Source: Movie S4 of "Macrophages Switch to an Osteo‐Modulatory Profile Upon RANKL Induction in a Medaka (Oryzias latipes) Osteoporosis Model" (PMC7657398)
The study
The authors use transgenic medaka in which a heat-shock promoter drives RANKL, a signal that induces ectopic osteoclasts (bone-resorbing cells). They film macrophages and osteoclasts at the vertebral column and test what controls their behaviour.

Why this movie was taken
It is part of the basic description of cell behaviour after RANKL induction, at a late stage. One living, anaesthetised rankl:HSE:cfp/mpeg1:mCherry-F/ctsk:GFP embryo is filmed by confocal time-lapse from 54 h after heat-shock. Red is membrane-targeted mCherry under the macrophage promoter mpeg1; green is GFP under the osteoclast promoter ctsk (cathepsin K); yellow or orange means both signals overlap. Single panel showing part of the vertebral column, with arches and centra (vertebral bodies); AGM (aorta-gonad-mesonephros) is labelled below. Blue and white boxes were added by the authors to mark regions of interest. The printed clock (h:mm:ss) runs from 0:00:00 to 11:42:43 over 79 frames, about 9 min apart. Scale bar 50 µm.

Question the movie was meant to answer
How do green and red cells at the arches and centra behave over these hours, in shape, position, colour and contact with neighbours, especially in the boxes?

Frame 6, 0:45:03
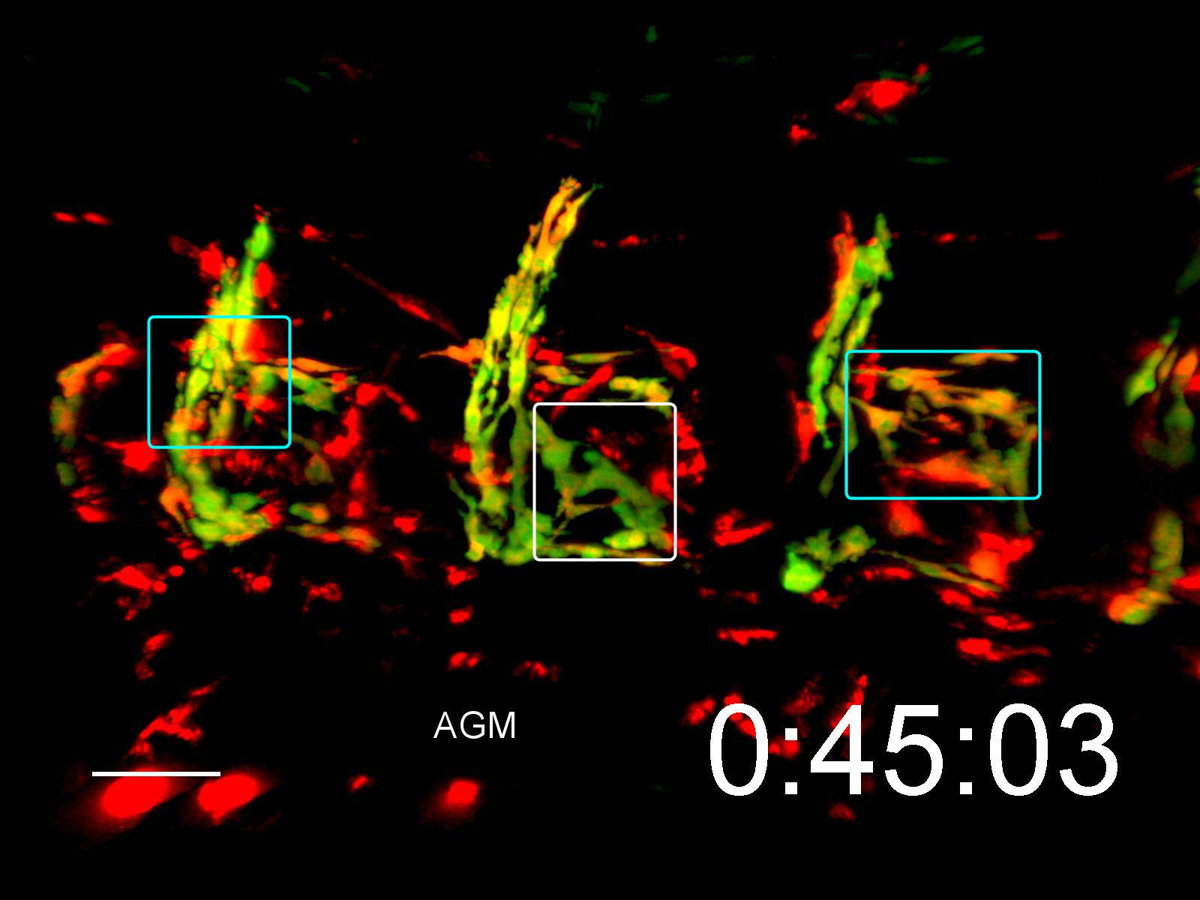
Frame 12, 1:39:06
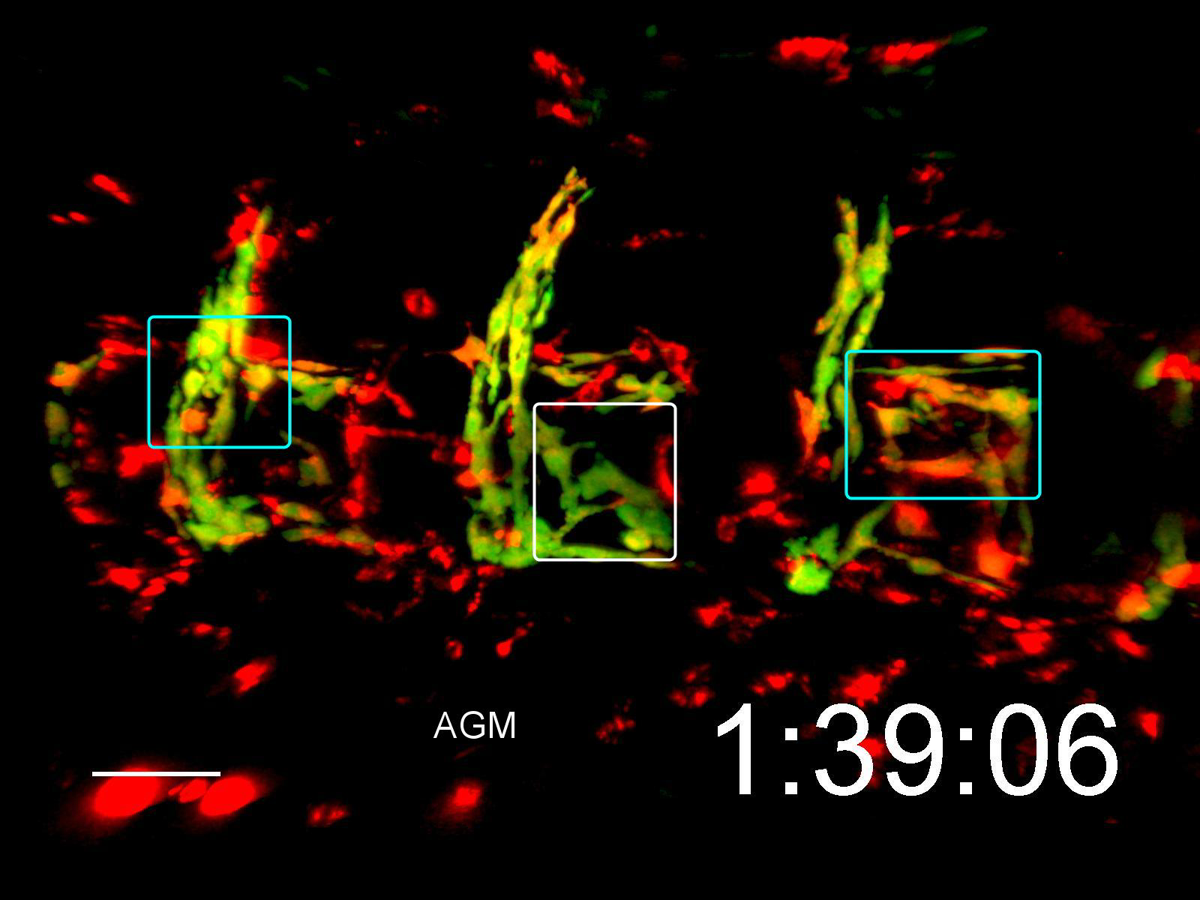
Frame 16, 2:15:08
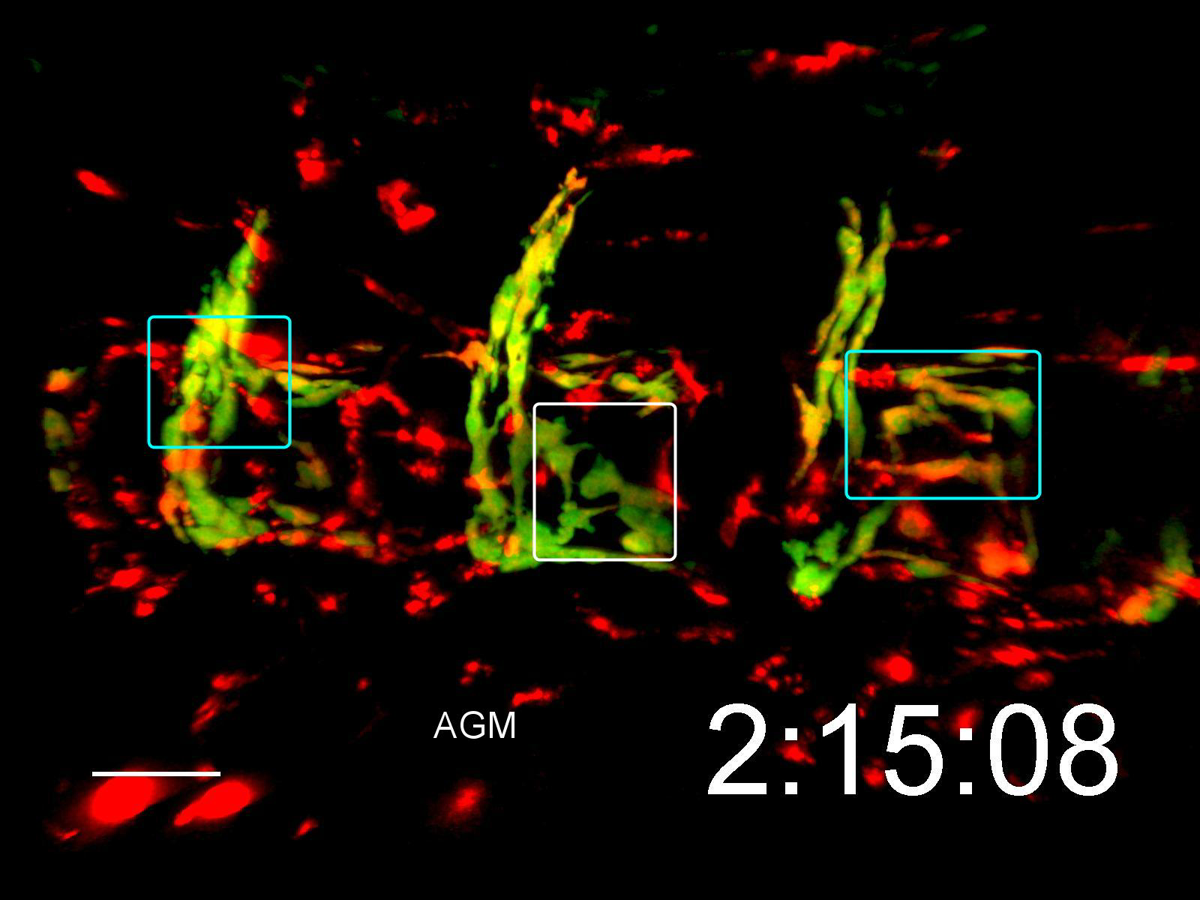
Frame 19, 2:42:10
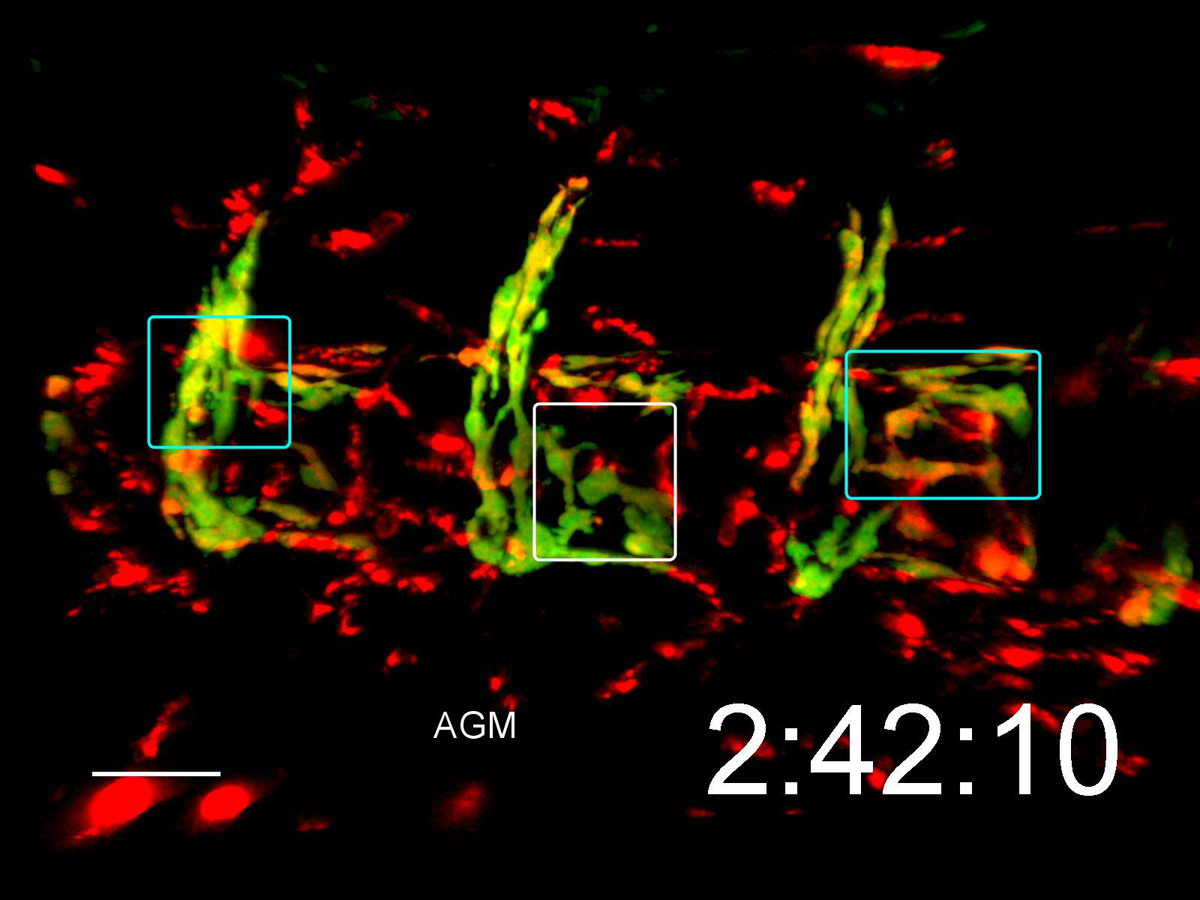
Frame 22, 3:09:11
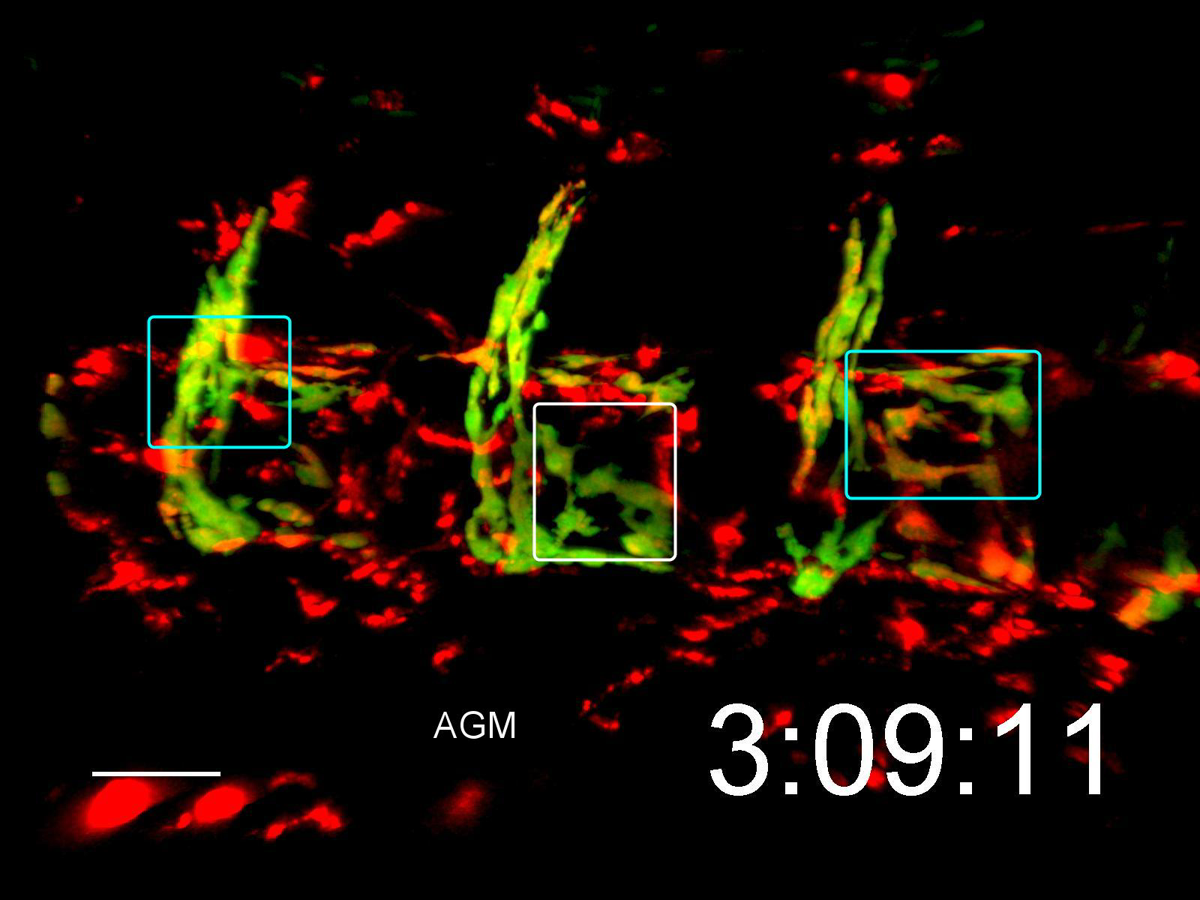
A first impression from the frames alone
Stationary mpeg1-rich cells become ctsk-dominant in place over hours. In the frames, three mpeg1-rich cells with little or no ctsk keep their positions and outlines. ctsk then rises and mpeg1 falls within the same outline. Beside the third arch this starts near 1:39. The two centrum cells change mainly from 3:09 to 4:57. Macrophage-lineage origin of osteoclasts is established, but here single cells appear to be caught crossing over after settling on bone, without visible fusion with a ctsk-positive partner. The inference is that settling comes before ctsk onset, so bone contact or a fixed niche may license differentiation. The gradual, cell-filling change argues against passing overlap.

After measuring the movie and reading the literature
Red macrophages abruptly turn green beside osteoclasts
In one fish, three of three nearly stationary macrophage-like cells on bone turned green in abrupt steps of about 10 to 30 minutes beside already green osteoclasts, which fits cell fusion better than slow change in place, although the fusion itself could not be proved.

Osteoclasts arise from macrophages and enlarge by fusion. The first reader picked three mpeg1-rich cells on bone and proposed that each settles and then slowly switches on ctsk, without fusion. The cells and the end state are real; the slow time course is not.

The limits come first. This is one embryo, shown as maximum projections without nuclei, so fusion cannot be demonstrated. If green came from a neighbour, the neighbour should dim. It dims enough in one of three cells, about half enough and within noise in a second, and not at all in the third; for the first, the local green total even rose in the step interval. Red appears to enter the neighbour in one of three. Steps of equal size also occur elsewhere in 0.9-4% of matched image boxes as cells move.

What is seen, in three of three cells, is a plateau of low GFP, a jump, and another plateau. The upper-left centrum cell rises 2.6-fold in one nine-minute interval (frames 22-23); the lower-right cell rises 1.65-fold over frames 27-29 after almost three flat hours. In the arch cell, red pixels carrying GFP go from 23% to 77% between frames 11 and 12 and reach 100% by frame 16, and the red silhouette, tail included, turns green. In all three, red drops 36-49% across the step, against about 6% in green areas generally, while whole-field green changes by 1% or less. Each cell touches a green osteoclast in projection.

A jump with simultaneous loss of membrane red is best explained by dilution into a larger shared cell, that is, fusion; I put this at 60%. A green cell sliding past, or a red macrophage leaving, is the main rival, especially for the lower-right cell. Slow, cell-autonomous onset fits worst. It does exist: in Movie S3 one clean ventral cell gains GFP smoothly from 20 to 85 over 40 frames, so the measurement can see it.

The paper already holds most of this. It states that macrophages gradually differentiate and that reduced motility precedes differentiation and fusion, and it titles this movie 'Fusion of differentiating osteoclasts'. It does not, in the passages and figures read, describe these cells; its stills are two hours apart. Fusion of mononuclear cells with osteoclasts is known in culture, and osteoclast fusion has been filmed in mice.

The idea that bone contact licenses differentiation gains no support from these cells. What remains is a caution: here a red cell turning green may have received its neighbour's GFP. Raw z-stacks and a nuclear marker would decide.

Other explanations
1. Green osteoclast sliding over or under the red cell in projection, or a bright red macrophage leaving from on top of an already weakly green cell: 22%; strongest for B, whose red was saturated with passing macrophages nearby, and for A, whose local GFP total rises. For: maximum projection; steps of this size occur elsewhere by cell movement. Against: GFP takes the red silhouette, including C's tail.
2. Cell-autonomous ctsk onset after settling on bone (first reader): 15%. For: low early GFP and slow creep in A and B; the budget test does not exclude new synthesis. Against: 2.6-fold summed GFP in 9 min then a plateau is hard to get from transcription (established knowledge), and red falls too fast.
3. Phagocytosis of osteoclast debris: under 5%; signal is diffuse, unlike the fragments in Fig S2.
4. Photobleaching and display scaling: explain the slow field-wide red loss (median 158 to 90 over 43 frames), not the GFP steps.

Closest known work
Nearest: PMC7657398 (source, opened): labels this movie as fusion of differentiating osteoclasts. Left as possibly new: the ctsk-low state of three partners and the timing of the step.
PMC3349023 (opened, passages): fusion of mononuclear cells with multinucleated osteoclasts is frequent in live culture; same asymmetry, no lineage reporters, not in vivo.
PMC6221100 (opened, passages): human time-lapse, mono/mono, mono/multi, multi/multi fusion classes; in vitro.
PMC4048669 (opened, passages): heterogeneity in maturation between fusion partners; in vitro.
PMC7938889 (opened, passages): two-reporter intravital mouse imaging; osteoclasts fuse in vivo and osteomorphs rejoin osteoclasts; not a ctsk-low macrophage joining.
PMC4770141 (opened, passages): medaka aggregation and possible fusion under bisphosphonate, not observed without it.
Searches returned no fish paper, apart from the source, with this two-colour step; the search covers titles and abstracts of open papers only.

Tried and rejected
Drift, repeated frames, field-wide gain or focus change, bleaching as causes of the GFP rise: rejected. GFP budget and red transfer as tests of fusion: did not support it in most cells. Rarity of the step as evidence: the first null used unmatched boxes and overstated it; the matched null shows moving cells give equal steps in 0.9-4% of box-times. First fixed ROI for C missed the moving cell. A check ran out of memory and was rerun. S3 ventral cell used only to frame 40, when it leaves its box (its 0.91 maximum log2 step lies after that); the S3 left cell is noisy.

